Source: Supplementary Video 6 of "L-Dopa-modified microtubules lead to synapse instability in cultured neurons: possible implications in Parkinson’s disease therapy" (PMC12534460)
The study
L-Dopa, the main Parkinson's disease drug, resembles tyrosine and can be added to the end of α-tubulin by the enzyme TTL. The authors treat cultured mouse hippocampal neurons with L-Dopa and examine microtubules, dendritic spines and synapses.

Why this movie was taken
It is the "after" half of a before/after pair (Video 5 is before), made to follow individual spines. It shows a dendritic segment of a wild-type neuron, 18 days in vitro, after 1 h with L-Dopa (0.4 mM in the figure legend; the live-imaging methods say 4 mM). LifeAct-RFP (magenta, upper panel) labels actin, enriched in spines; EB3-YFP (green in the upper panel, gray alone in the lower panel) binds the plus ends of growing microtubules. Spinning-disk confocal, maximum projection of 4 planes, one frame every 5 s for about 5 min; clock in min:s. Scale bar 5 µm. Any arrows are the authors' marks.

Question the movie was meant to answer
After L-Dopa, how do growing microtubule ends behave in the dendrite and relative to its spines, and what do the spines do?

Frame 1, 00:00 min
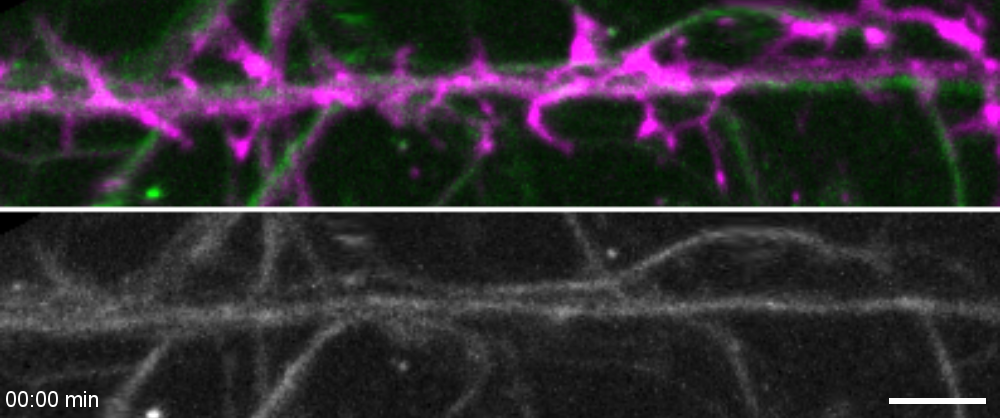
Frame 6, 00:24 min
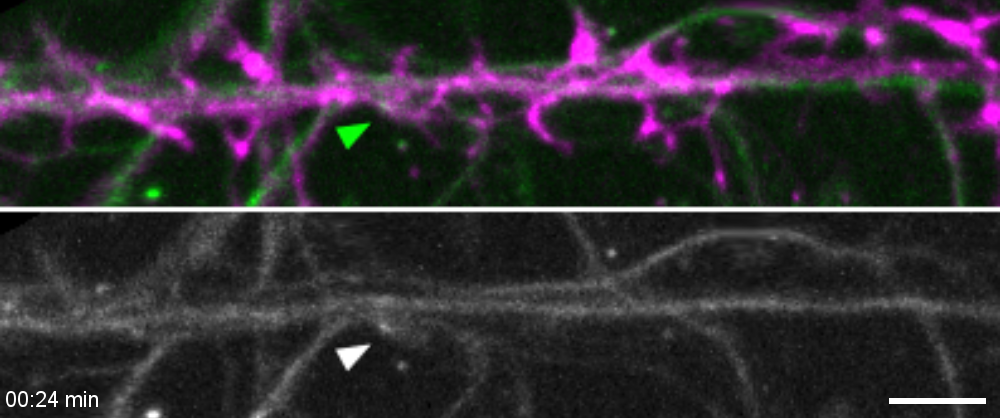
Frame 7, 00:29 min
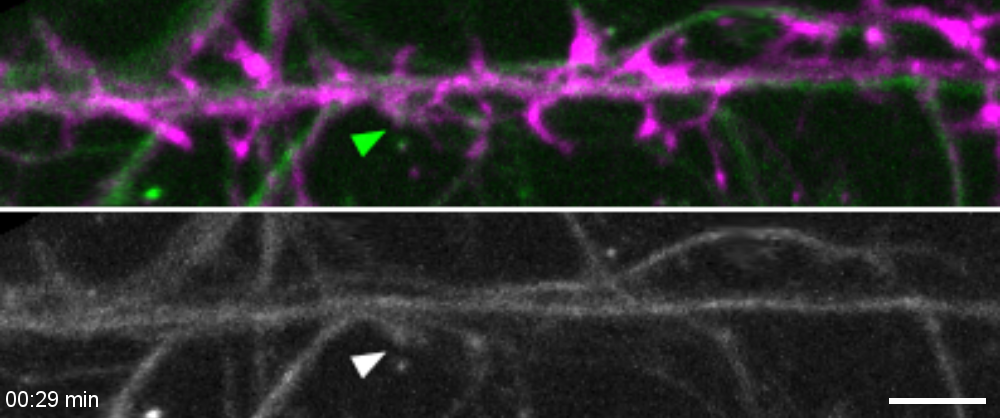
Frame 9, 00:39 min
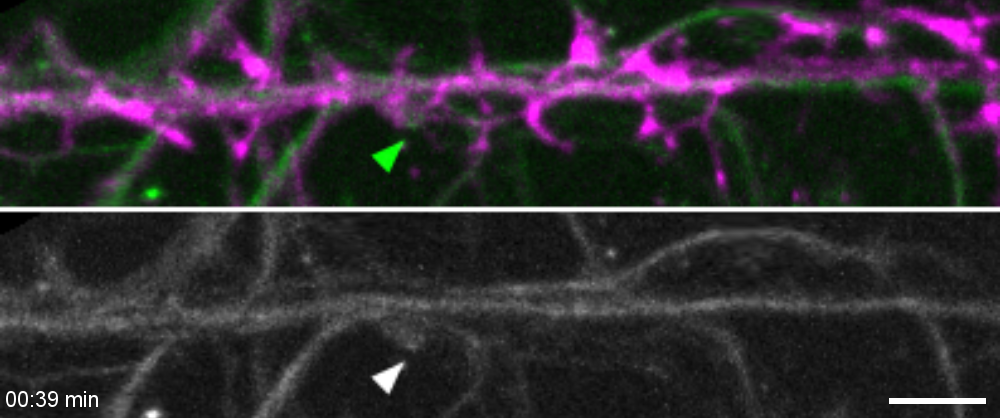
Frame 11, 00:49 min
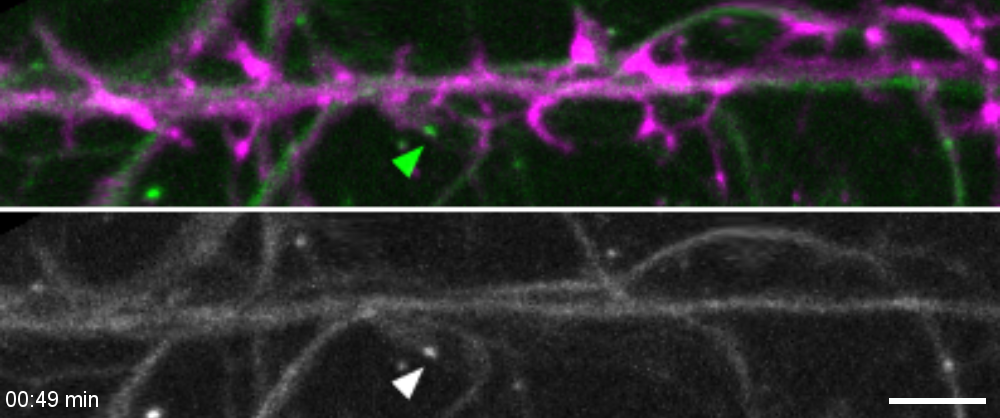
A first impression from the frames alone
Growing ends are scarce in the dendritic shaft while neighbouring neurites keep growing microtubules. Seen: the shaft carries mostly continuous EB3 signal with only a few short tracks (for example around 01:53-02:02, 02:27 and 03:51-04:00), while comets move in adjoining neurites throughout. The earlier comparison with the before movie found about seven times more comets per frame in this shaft. Inference: a cell- or compartment-specific change, such as altered tubulin tails changing rescue or nucleation in stable dendritic bundles, or damage to this neuron. Comets in the same focal planes argue against simple defocus.

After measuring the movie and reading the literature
Microtubule growth nearly stops in one treated dendrite
In the one dendrite filmed before and after an hour with L-Dopa, visible growing microtubule ends became roughly five- to fifteen-fold rarer, while six thin neighbouring processes taken together changed little but varied widely one from another, and the film cannot tell whether L-Dopa, the treatment buffer or the earlier imaging was the cause.

What cannot be shown comes first. There is one before/after pair, one dendrite, and no vehicle or imaging-only pair, so no cause can be assigned. The one other wild-type neuron filmed after L-Dopa (Video 2) is not depleted: 2.05 spots per 10 µm per frame, against 1.99 in its vehicle control.

What is seen is clear. Growing microtubule ends carry EB3 and glide as bright spots. Before treatment the 53 µm shaft gives dozens of long tracks; afterwards only a few short ones. Spots standing out from each pixel's own median fall 4.6-, 8.8- or 14.9-fold as the threshold rises, with at most one false positive in the after film. At a very low relative threshold the comparison reverses, where noise dominates, so the loss is shown for bright comets only.

The neighbours are a weaker point. Pooled over six thin neurites, the middle-threshold rate goes from 0.20 to 0.15. But three fell, two rose and one was essentially silent in both, and the interval on their change runs from a four-fold rise to a nearly six-fold fall. The shaft's fall is still larger than theirs, by 6.6-fold (interval 1.5 to 43). 'Neighbours keep growing' holds as a pooled statement about one field.

Optics do not easily explain it. Shaft EB3 is 27% dimmer while the neurites are level, but added comets are recovered even at a third of their brightness. Enough blur to remove them would widen the shaft line to 0.93 µm; it is 0.59 µm. A tilt of the dendrite out of focus remains possible, since the surviving line may be an axon.

As for cause, I favour a change of state of this neuron, at about 50%. The published effect on lifetime and catastrophes is about 12%, growth length and speed are unchanged, and the paper's example L-Dopa kymograph still holds many tracks. The treatment solution lists no glucose, low calcium and butyrate, yet Videos 1 and 2 should have had the same solution and are full of comets, so the bath alone is not enough. Receptor activation by oxidised DOPA is possible, and NMDA-induced depression is reported to quiet dendritic microtubules. The tubulin-tail account gets about 20%.

The paper shows the change in Fig. 4h without comment and plots properties of tracks that exist. Counting comets per length in its eight paired cells, beside a vehicle pair, would show whether this dendrite is an exception.

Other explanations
(1) Tubulin-tail effect of L-Dopa in an extreme cell: about 20%. For: same direction as the paper (shorter lifetime, more catastrophes; TTL-dependent on average). Against: far larger than the reported means; V2 not depleted; the one low-comet movie by dF/F among the treated unpaired films is a TTL knockout (V4), where L-Dopa cannot be incorporated.
(2) Glutamate-receptor/calcium form of the cell-state account (counted within the 50%): NMDA-induced depression is reported to reduce dendritic microtubule dynamics and spine entry (Kapitein 2011, as described in PMC3214068); oxidised DOPA yields the non-NMDA agonist TOPA quinone. Untested here.
(3) Defocus or tilt of the shaft: 12%. Blurring V5 until its count matches V6 (sigma about 6 px; 65 vs 59 spots) widens the shaft line to 0.93 µm, but V6's line is 0.59 µm (0.67 before), and LifeAct is as sharp (0.202 -> 0.225). But real defocus is not lateral blur, and the surviving EB3 line may be an axon lying on the dendrite, so it is not excluded.
(4) Bleaching or display scaling: 5%. Neighbours' intensity matches and dimming fails the count test.
(5) EB3 lost from plus ends or from this cell while growth continues: 13%. Shaft EB3 did fall 27%; EB3 reports binding, not growth itself. Untested.

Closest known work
Nearest opened: PMC3214068 (passages). It reports synaptic NMDA-receptor activation raising spine invasion, and its discussion says Kapitein et al. 2011 (J Neurosci; not opened, not found in the open set) saw NMDA-induced depression decrease microtubule dynamics in the dendritic shaft and spine invasion. Same: loss of dynamic microtubules in the shaft. Different: trigger, and no L-Dopa. What is left as new: only that such a loss is visible in one L-Dopa before/after pair, with pooled neighbours less affected.
PMC12534460 (source, opened): modest change in comet lifetime and catastrophes. PMC9337816 (opened, passages): same EB3 assay and 0 h/2 h spine-fate design with amyloid-beta, comet density defined, and unchanged in mutant-APP neurites. PMC7393236 (opened, passages): DOPA oxidation to an excitotoxin; no microtubules in the passages. PMC5955587 (abstract opening only): calcium-dependent fall of EB3 comet motility in PC12 growth cones. Search on glucose or ATP deprivation and EB3 comets found nothing close.

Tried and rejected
Automatic track linking: shuffled null nearly as high as the data in crowded V5, so spot counts and kymographs were used. Low contrast threshold (dF/F > 0.3): reverses the sign, V6 above V5, even after subtracting inverted false positives; judged noise-limited because V6 is dimmer, but it means faint comets are not settled. Neurites one by one: too few spots; tested pooled by bootstrap instead. Dimming and lateral blur: tested, neither sufficient. Cross-movie comparison of V3/V4 changes size with the measure. Authors' arrows avoided or masked.

